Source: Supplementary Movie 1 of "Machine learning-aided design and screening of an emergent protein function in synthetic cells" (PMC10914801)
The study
The authors use a machine-learning model to generate artificial variants of MinE, a bacterial protein that works with MinD in placing the division site of E. coli. They rank the variants computationally, then test 48 of them (synMinEv1-48) in cell-free droplets, and some later in E. coli cells.

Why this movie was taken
It belongs to the droplet screen and shows variant synMinEv25. There are no living cells. The variant was made in a cell-free expression system and enclosed, with 1 µM purified EGFP-MinD, 2.5 mM ATP and 10 g/L BSA, in droplets in oil bounded by lipid (POPC/POPG, 70:30). Green is EGFP-MinD, which can be in the droplet interior or on the lipid membrane at its edge; synMinEv25 itself is not labelled. Single-panel confocal view of many droplets of different sizes. The printed clock (mm:ss) runs from 00:00 to 05:00 over 61 frames, so about 5 s per frame (the methods state 10 s intervals). Scale bar 20 µm.

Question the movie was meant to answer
How is EGFP-MinD distributed within the droplets when this variant is present, and does that distribution change over time?

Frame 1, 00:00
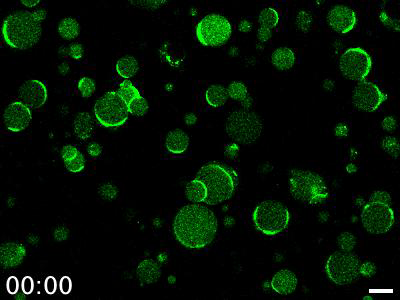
Each droplet is a minimal Min system: EGFP-MinD, ATP, the unlabelled variant synMinEv25 and a lipid boundary standing in for the bacterial inner membrane. From other work, ATP-bound MinD dimerises, inserts its C-terminal amphipathic helix into anionic lipid (here POPG) and recruits more MinD. MinE binds this membrane MinD and triggers ATP hydrolysis, sending MinD back to the interior to exchange nucleotide and rebind. Cooperative attachment plus delayed, MinE-driven release can produce travelling waves or pole-to-pole oscillations. The experiment asks whether a computer-designed MinE can close that cycle.

At this moment MinD is split between solution and membrane, and its membrane pool is often polarised. Many droplets carry a MinD-rich crescent over part of their edge while the rest of the rim is barely above the interior. The crescents face different directions in different droplets, so a shared cause such as uneven illumination is unlikely. Other droplets, including some large ones, hold MinD almost evenly in the interior; they may be in a detached phase, or cut away from their equator. MinD binding membrane without any release would be expected to coat the rim more evenly, so the crescents hint at MinE activity. One frame cannot separate a moving wave from a fixed patch.

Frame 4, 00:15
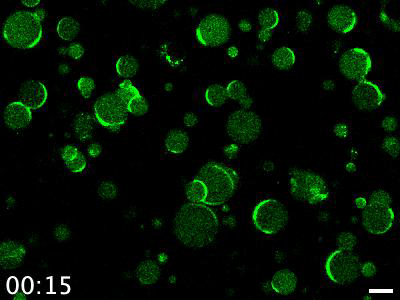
MinD is cycling on and off the membrane, so synMinEv25 appears to drive release as well as permit binding. In the largest central droplet, MinD left its lower rim within about 5 s and the interior became uniformly filled. By 00:15 the interior had dimmed as a thin new MinD layer formed on the opposite, upper side. That order, release, mixing, then rebinding elsewhere, fits MinE-stimulated ATP hydrolysis followed by nucleotide exchange and cooperative reattachment.

Its neighbour behaves more like a travelling zone: MinD disappears from one flank while building up on the other, with the interior staying low. The large droplet at the upper left also moved its crescent to the far side, and several smaller, evenly filled droplets gained rims. Droplets are out of phase, as expected for independent compartments, and some crescents barely moved. The even interiors seen earlier can therefore be a detached phase, at least in some droplets. A full period is not yet visible.

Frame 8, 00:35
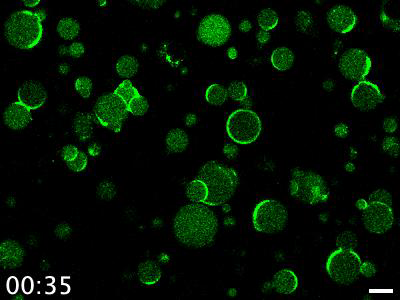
MinD is being recruited and released in more than one spatial pattern. In the droplet above the central group, soluble MinD nearly doubled between 00:05 and 00:25 although no rim was visible to supply it, so it was probably released from membrane above or below the section. It then attached around the whole visible rim, faintly at 00:30 and strongly by 00:35, while the interior emptied. Such rapid, near-synchronous loading fits cooperative recruitment from a shared pool, either as a whole-membrane pulse or as binding at one pole cut by the section.

The largest central droplet strengthened its upper MinD layer until 00:20, shed it by 00:30 and refilled its interior. This second release, from the side opposite the first, supports repeated cycling. Two smaller droplets moved their crescents to the opposite side, one through an evenly filled state, as expected for pole-to-pole switching.

Other crescents persist or only shift along the rim, possibly reflecting slower waves or different MinE-to-MinD ratios or droplet geometry.

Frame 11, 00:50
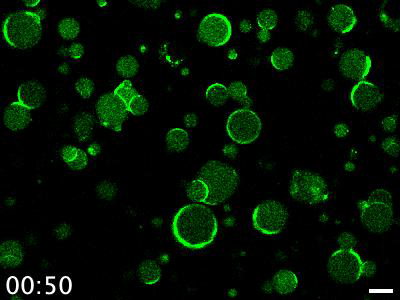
SynMinEv25 supports a full MinD cycle: in the largest central droplet, MinD has returned to the side it occupied at the start, after release, binding opposite and a second release. Its first lower coat was already clearing at 00:00, so the 40 s to this reloading is only part of a period. MinD attached there first by 00:40, then spread around almost the whole rim by 00:50 while the interior emptied. This order fits cooperative recruitment spreading from a local start, so the cycle is not strictly pole-to-pole.

The top-centre droplet made a similar transition, staying filled until 00:40 and then loading from one side. The droplet that coated evenly at 00:35 is now losing MinD from its whole rim, though release is so far slow and incomplete. The large upper-left droplet switched sides again through a nearly even interior, whereas the droplet beside the central one moved its crescent along the rim, as a travelling wave would. So does the lower droplet of the touching pair near the right edge, more slowly: since the start its crescent has crept from the outer flank over the top.

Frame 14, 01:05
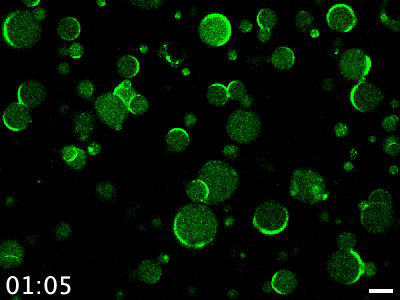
MinE-driven release now dominates in two droplets that had loaded almost their whole rim. The evenly coated droplet above the central group dropped its remaining MinD by 00:55, and its interior has stayed filled since. Its visible rim had held MinD for about 20-25 s; release began gradually but finished fast and nearly completely, though one section cannot show whether the whole membrane emptied. Probably MinE builds up relative to membrane MinD until release outpaces recruitment, and rebinding then waits on nucleotide exchange and cooperative nucleation.

The largest central droplet held its coat until 00:55, then lost MinD from one flank first, refilling its interior while a thin layer lingers opposite. Its neighbour's crescent keeps sliding along the rim without the interior filling, so attachment ahead roughly balances release behind. Several smaller droplets switched sides, one through an evenly filled state, and two filled droplets near the upper left gained rims. In the touching pair near the right edge, the lower droplet's crescent has slid on from the top to the left flank, another travelling wave, while the upper droplet's crescent stays on its right flank.

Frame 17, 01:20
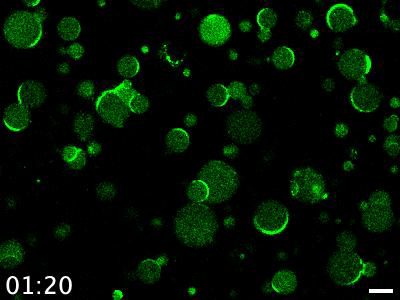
In several droplets MinD has returned to solution and is now rebinding, often away from where it was released. The largest central droplet dropped its remaining coat by 01:10 and mixed evenly. Its initial rim emptied by about 00:05 and this coat by 01:10, so a full cycle takes roughly 65-70 s here.

The formerly coated droplet above the central group stayed filled until 01:10, then its interior dimmed markedly by 01:20 without a visible rim. MinD is probably binding membrane above or below the confocal section; bleaching is unlikely, since neighbours stayed bright. The central droplet's milder dimming may have the same cause.

The large upper-left droplet switched sides again through an even state at 01:15, and the irregular droplet in the left cluster loaded one flank. The top-centre droplet shed its rim. In the touching pair near the right edge, the upper crescent persists while the lower one weakens as it slides from the left flank onto the lower rim.

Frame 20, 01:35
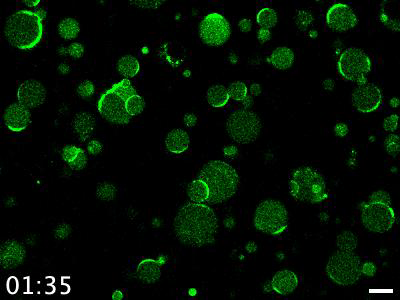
MinE-driven release and rebinding now reach a slow patch. In the upper droplet of the touching pair near the right edge, MinD builds a new zone on the opposite flank from about 01:25 while the old crescent shrinks. The zones coexist, and the interior has dimmed by about a quarter, so the new zone probably draws on both soluble MinD and MinD released from the old one. In its partner, the crescent slides along the lower rim.

In the formerly coated droplet above the central group, the interior stayed dim until 01:30 and has partly recovered. Recovery argues against bleaching and fits MinD binding outside the focal plane, then being released.

The largest central droplet formed a thin upper layer that largely faded by 01:35. Its interior had dimmed about as much as under its full lower coat, so this thin arc is probably the visible edge of a larger MinD zone mostly outside the section. Its neighbour's crescent, previously sliding, has shrunk while its interior refilled, so release there now outpaces attachment. The upper-left droplet extended its coat as its interior emptied, whereas the small droplet left of the formerly coated one switched sides through a nearly even state.

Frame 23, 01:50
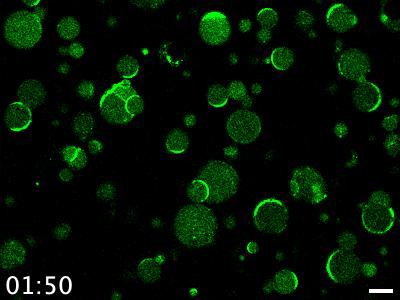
MinD is nucleating new membrane zones, in some droplets from filled interiors. In the droplet right of the largest central one, a broad arc appeared by 01:40 opposite a residual patch that lingered until 01:45 and was gone by 01:50, as the interior emptied. Attachment was faster than final clearance; probably the old patch is MinE-rich and favours release, so exchanged MinD-ATP rebinds where MinE is scarcer. A filled droplet near the upper right likewise built a one-sided crescent within 10-15 s. In the large lower-right droplet, by contrast, the crescent crept along the lower rim to the left flank without the interior filling, as a travelling wave would.

Release dominates elsewhere. The upper-left droplet shed its coat mostly by 01:45 and is evenly filled. In the largest central droplet the thin upper layer vanished and the interior kept brightening, as expected if MinD is also being released from membrane outside the section.

In the touching pair's upper droplet, one zone disappeared and the other then weakened as the interior refilled. Its partner's crescent kept sliding along the rim.

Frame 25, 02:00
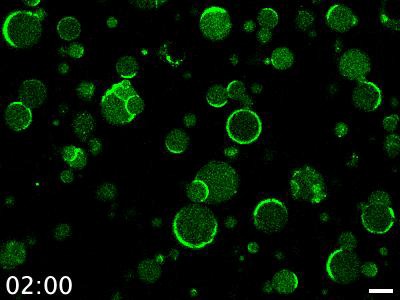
MinD is reloading membranes it has used before, so synMinEv25 supports repeating cycles. The pulsing droplet above the central group went from filled to fully rimmed within about 5 s, roughly 80-85 s after its previous coat appeared. Because its interior dimmed midway between the two coats without any visible rim, my whole-rim pulse may really be a pole-to-pole switch along the optical axis, with the section cutting through one cap; a single plane cannot settle this.

In the largest central droplet, MinD attached along the lower rim by 01:55, then spread up both flanks, leaving the top nearly bare as the interior dimmed. It began on this same side at about 00:40, giving a period near 75 s. Lateral spread from a local start again fits cooperative recruitment.

The upper-left droplet also rebuilt a crescent within 5 s. Release finished in the touching pair's upper droplet, now evenly filled, while its partner kept its crescent. These opposite phases confirm independent timing.

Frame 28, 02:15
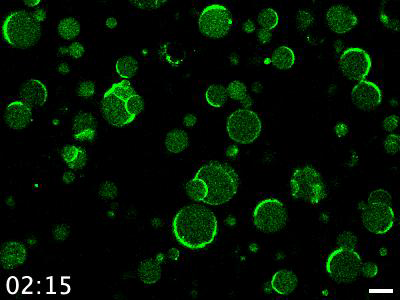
MinD release and reattachment are again fast switches separated by slower holding phases. The pulsing droplet above the central group kept its complete coat until 02:10, then lost most of it within about 5 s as its interior refilled. This second coat lasted roughly 15-20 s, close to the first, suggesting that synMinEv25-driven release overtakes recruitment after a reproducible delay. Near-simultaneous loss around the rim fits either a true pulse or an axial switch.

The touching pair's upper droplet stayed filled until 02:05, then built a broad crescent by 02:10 that strengthened as soluble MinD fell, as expected for cooperative recruitment. Its partner's crescent kept sliding and has reached the top. Near the bottom right, a smaller droplet switched poles through an almost even state.

In the left cluster, a bright body appeared against the lower part of a dim droplet at 02:10, within one frame. It is probably a second, MinD-rich droplet drifting in and coming to rest there, rather than new binding by the dim one. The largest central droplet largely kept its coat, so its holding phase is longer.

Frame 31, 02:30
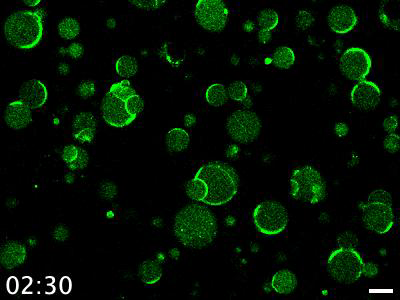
MinE-driven release has now emptied the largest central droplet's membrane. Its coat thinned by 02:20 as the interior brightened, and was gone by 02:25, leaving MinD evenly dissolved. The previous clearance ended near 01:10, so release recurs after about 75 s, matching the interval between its loading phases. MinD there was therefore held longer than in the pulsing droplet, which is now fully cleared, but not trapped.

In the droplet to its right, MinD left the top first while the interior rose. By 02:25 it had loaded a strong new lower arc and the interior fell again, with the left flank bridging both zones. That is probably a wave advancing in bursts, drawing on a briefly enlarged soluble pool.

The upper-left droplet switched poles through a fully even state at 02:25, then rebuilt an opposite crescent within 5 s. Several filled droplets also nucleated one-sided rims. The top-centre droplet drifted partly out of view, taking its upper crescent with it, so its release can no longer be followed. The touching pair kept both crescents, so timing remains local to each droplet.

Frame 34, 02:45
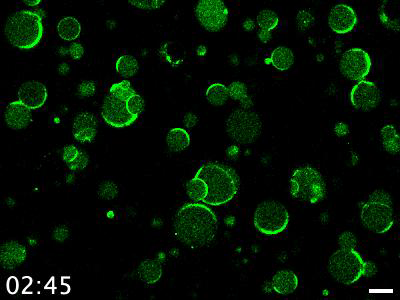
MinD now completes a pole switch in the largest central droplet. From an evenly filled interior it bound a thin upper patch at 02:35, which grew into a broad arc by 02:40 and strengthened as the interior dimmed. Its previous coat began on the lower side, so rebinding again favours the opposite membrane. This is the same phase as the thin upper layer near 01:30, about 70-75 s earlier, but more of the zone now lies within the section.

The pulsing droplet above the central group dimmed from 02:35 without a visible rim, about 80 s after its first such dimming and midway in its coat cycle. This recurrence strengthens the case for pole-to-pole switching along the optical axis, rather than a whole-rim pulse.

The droplet right of centre and the large one near the lower right moved crescents along their rims, as travelling waves would. Two smaller droplets switched sides through filled states, while a small upper-left droplet coated its whole rim within 5 s.

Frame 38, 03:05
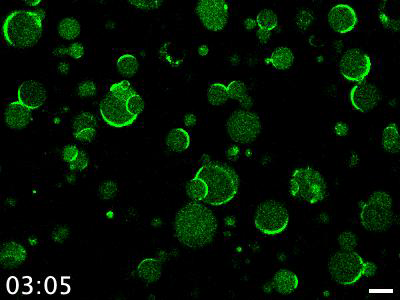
MinE-driven release and opposite-side rebinding are completing repeat switches. The largest central droplet held its upper MinD layer until 02:55, then shed it into an evenly filled interior by 03:05, about 40 s after its lower coat cleared. That fits a roughly 75-80 s full cycle in which both sides load. The large upper-left droplet took a similar path: its crescent weakened by 02:55, MinD was almost fully dissolved at 03:00, and a strong opposite crescent formed within 5 s, probably where MinE was scarce.

The pulsing droplet above the central group recovered its interior MinD by 03:05, about 80-85 s after its previous recovery. This again fits release from a pole outside the section. The small upper-left droplet also lost its whole-rim coat, by 03:00.

In the touching pair at the far left, MinD slid from one flank of the upper droplet to the other while its interior stayed low, as a travelling wave would. In the left cluster, the body lodged against the dim droplet now shows a curved, MinD-rich edge, as expected for the membrane of a second, overlapping droplet.

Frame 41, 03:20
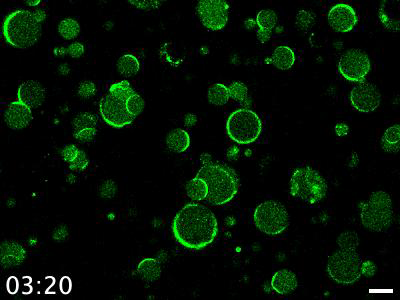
SynMinEv25 keeps MinD cycling with regular timing, as two droplets now load membrane for the third time on schedule. In the largest central droplet, MinD bound the lower rim by 03:10, then spread up both flanks, with a separate patch at the top by 03:15, to cover nearly the whole edge by 03:20 as the interior dimmed. Loading began on this side near 00:40, 01:55 and 03:10, so the period is about 75 s. The timing held whether the intervening upper layer looked faint or strong, as expected if that layer lies partly outside the section.

In the pulsing droplet above, a faint rim at 03:15 became a complete coat by 03:20, about 85 s after the last. This speed fits cooperative recruitment.

In the large lower-right droplet and in the touching pair near the right edge, crescents slid onto the lower rims and weakened without the interiors filling, so their MinD probably passed out of the section rather than dissolving. The smaller bottom-right droplet switched poles through a nearly even interior.

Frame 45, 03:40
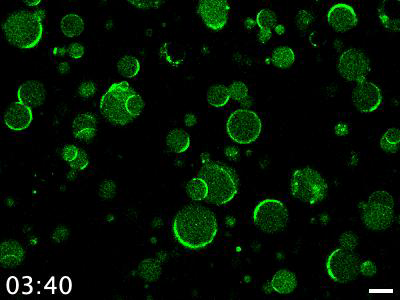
The large upper-left droplet shows how regular synMinEv25-driven switching can be. MinD mostly cleared its left crescent by 03:30, was evenly dissolved at 03:35, and formed a strong crescent on the opposite, lower-right flank by 03:40. Its earlier even states came at 02:25 and 03:00, so it switches every 35 s or so, giving a full cycle near 70 s.

Release is starting in the largest central droplet, where MinD left the top first while the lower rim persists and the interior brightens. The pulsing droplet above still has a complete but thinner coat, so release there is again gradual at first. The large irregular droplet in the left cluster lost its lower arc.

Elsewhere MinD is rebinding: the droplet right of the largest central one built a left-sided crescent as its interior dimmed, whereas the large lower-right droplet strengthened one with no change in its interior, as a wave arriving from the lower rim would. In the touching pair near the right edge, the upper droplet emptied its rim while its partner's crescent strengthened, so the two are cycling out of phase. In the far-left pair, the lower droplet's MinD zone advanced from the shared contact down its right flank while a second zone lit up on its lower rim; the two had joined by 03:40.

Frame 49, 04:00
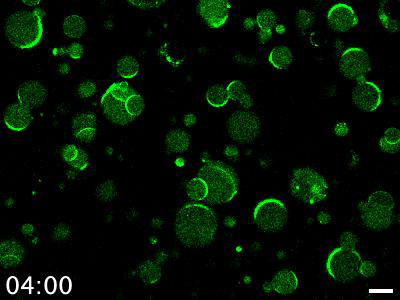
MinE-driven release and opposite-side rebinding have completed another switch in the largest central droplet. MinD left most of the lower rim by 03:45, was evenly dissolved at 03:50, then dimmed slightly before forming an upper arc by 04:00. Its last two lower-coat clearances were about 75 and 85 s apart, so the cycle is regular but not as fixed as I implied.

The pulsing droplet above shed its coat within 5 s, by 03:45, after about 20-25 s bound. Its interior has since dimmed without a visible rim, for the third time at the expected phase. This further favours rebinding at a pole outside the section.

In the touching pair near the right edge, the upper droplet stayed filled until 03:50, then nucleated an upper crescent within 5 s, while its partner kept its own. The upper-left droplet and the droplet right of the largest central one largely held their crescents, so there recruitment still balances or exceeds release.

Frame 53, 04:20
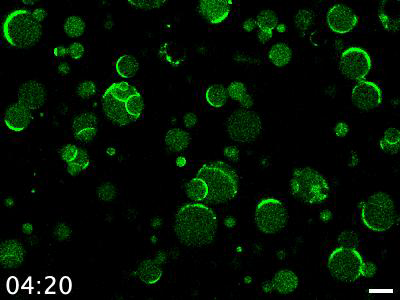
The large upper-left droplet keeps synMinEv25-driven switching almost clock-like. MinD held its right-hand crescent until 04:05, was evenly dissolved at 04:10, and had built a strong crescent on the opposite flank by 04:20. Even states at 02:25, 03:00, 03:35 and 04:10 are each 35 s apart, so the 70 s cycle shows no obvious slowing; ATP supply is probably not yet limiting.

MinD travels along the rim elsewhere. In the small droplet above the left cluster's irregular one, the crescent slid from the bottom to the left flank while the interior dimmed, and the large lower-right droplet's crescent moved from its left side to its top. These waves probably advance as MinD binds ahead and MinE releases it behind.

The filled droplet near the right edge above that one nucleated a left-sided crescent by 04:10, whereas two smaller droplets shed theirs into filled interiors. The largest central droplet strengthened its upper arc. The pulsing droplet above stayed dim and rimless, consistent with MinD held outside the section.

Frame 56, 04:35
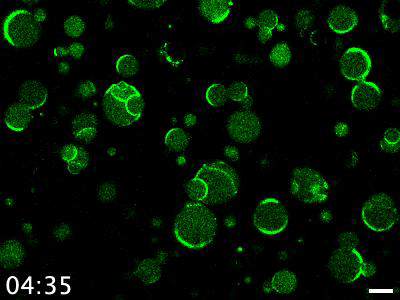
MinD in the largest central droplet has completed another switch: its upper layer thinned by 04:25, was fully dissolved at 04:30, and a lower crescent formed within 5 s. Loading on this side began about 85 s after the 03:10 event, against roughly 75 s before, so the period may be lengthening slightly; one interval cannot show that ATP or another component is running down.

The droplet to its right switches without a filled phase. MinD nucleated opposite the old crescent by 04:25 and spread into a broad lower arc by 04:35, while the old zone narrowed. Its interior stayed low, so a small soluble pool probably feeds the new zone as MinE erodes the old one.

The pulsing droplet recovered its interior by 04:35 with no visible rim, about 85 s after its last recovery, again fitting release from a pole outside the section. The smaller droplet to its left nucleated a crescent from a filled interior. In the large lower-right droplet, the crescent travelled from the top to the right flank as MinD cleared behind it.

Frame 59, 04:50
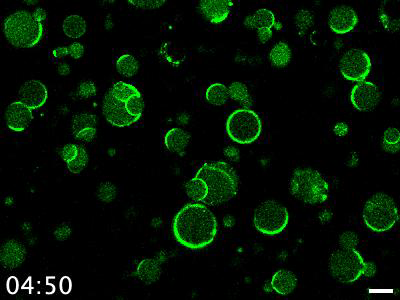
MinD is reloading membranes on schedule, nearly five minutes into synMinEv25-driven cycling. In the largest central droplet, the lower coat climbed the flanks by 04:40 while a separate patch strengthened at the top, and the two joined into an almost complete rim by 04:45. As in the previous loading, a second site contributes besides the spreading front, perhaps seeded by leftover MinD.

The pulsing droplet above gained a faint rim at 04:40 and a full coat by 04:45, its fourth, about 85 s after the last. Its period has hardly changed, and the upper-left droplet, nearly even at 04:45 and switched by 04:50, keeps its 35 s half-cycle. Neither suggests that ATP is running out.

In the droplet to the right of the largest one, MinD cleared the old upper zone by 04:45, completing its switch, while the interior stayed low. The small bottom droplet built a one-sided crescent, whereas the right-hand member of the upper-centre pair shed its rim and refilled.

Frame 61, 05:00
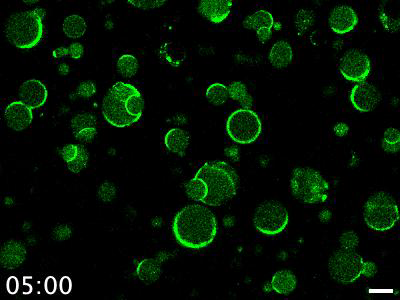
MinD is still cycling as the movie ends, with release and recruitment under way in different droplets. In the largest central droplet, MinD thins from the top of its nearly complete rim while the lower coat stays strong, the same order as near 03:40, so MinE-driven release again starts there. The pulsing droplet above holds its fourth coat, now about 15 s old and within its usual 15-25 s. The upper-left droplet strengthened its new crescent as its interior dimmed, as expected when recruitment drains the soluble pool.

In the far-left pair, the lower droplet cleared its bottom crescent while MinD built up opposite, a switch without a filled phase. The upper droplet of the right-edge pair slid its crescent downward, and the large lower-right droplet's crescent shrank to a short lower-right arc.

Over five minutes, synMinEv25 therefore supports sustained, repeated MinD redistribution, by switching and by travelling waves, without obvious ATP exhaustion. Why the modes differ remains open. In other droplets the MinD-to-MinE ratio selects between standing and travelling waves [PMC9177070]; geometry and contacts are further candidates.

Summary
Each droplet is a closed Min system in which EGFP-MinD moves between solution and lipid. From other work, ATP-bound MinD attaches cooperatively, and MinE triggers hydrolysis and release; the unlabelled synMinEv25 probably does this here. At 00:00 MinD was already polarised in many droplets. In the largest central droplet it repeatedly loaded the lower rim (from about 00:40, 01:55, 03:10 and 04:35), spread along the flanks and dissolved evenly, then bound on the upper side (00:15, 01:25, 02:35, 04:00), so its period is 75-85 s. The upper-left droplet switched sides about every 35 s throughout, with even states from 00:10 to 04:45. The pulsing droplet above the central group coated its visible rim at 00:35, 01:55, 03:20 and 04:45, holding MinD for 15-25 s each time. In other droplets, such as the lower one of the right-edge pair, the crescent circled the rim as a travelling wave, one turn in roughly 105-120 s, with an almost constant interior. Droplets kept independent phases, and cycling continued at 05:00 with little slowing, so ATP did not appear limiting.

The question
The movie answers it clearly: EGFP-MinD is divided between interior and membrane, usually unevenly, and the distribution changes repeatedly in most of the larger droplets. The largest central droplet has a partial lower rim at 00:00, an even interior at 01:10 and 02:25, and a nearly complete rim at 03:20 and 04:50. The even state at 04:10 between opposite crescents shows switching in the upper-left droplet. Not every droplet cycles: a small one touching its larger neighbour kept the same pattern for five minutes. Causation is answered only partly, because this movie has no MinE-free or wild-type control. The companion movie with the inactive variant synMinEv4 helps: MinD there coats whole rims and stays put for over three minutes, so cycling depends on which variant is present.

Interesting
1. The pulsing droplet dims without a rim midway between coats (01:20, 02:45, 04:10). Its interior therefore empties about every 42 s but its rim loads only every 80-85 s. The largest central droplet shows the same two-to-one pattern, with its second site visible on the upper side. MinD probably switches poles along the optical axis. I am fairly confident, though true pulsing between membrane and solution does occur early in other Min droplets [PMC6667215]; fast z-stacks would separate the two.

2. Where a small droplet touches the large one directly above the largest central droplet, its membrane stays MinD-rich along the contact in every frame, while its own interior stays constant. The larger neighbour meanwhile lost and rebuilt its crescent. The rest of the small droplet's rim shows little MinD, so simply adding two sparse membranes is unlikely to explain the arc. The contact may stabilise MinD or restrict MinE access. Confidence in the static arc is high, in its cause low; a membrane dye, FRAP and labelled synMinEv25 would test this.

3. Switching and travelling waves coexist in one preparation. In other droplets a higher MinE-to-MinD ratio favours standing waves, which also have the shorter period (54 s against 93 s), larger size favours them weakly, and encapsulated concentrations varied by less than 5% [PMC9177070]. Here too switching is faster and the two largest droplets I followed switch, but small ones do both, so size alone is not the cause. That the modes coexist is fairly certain, the cause is not; titrating purified, labelled synMinEv25 in size-controlled droplets would test it.

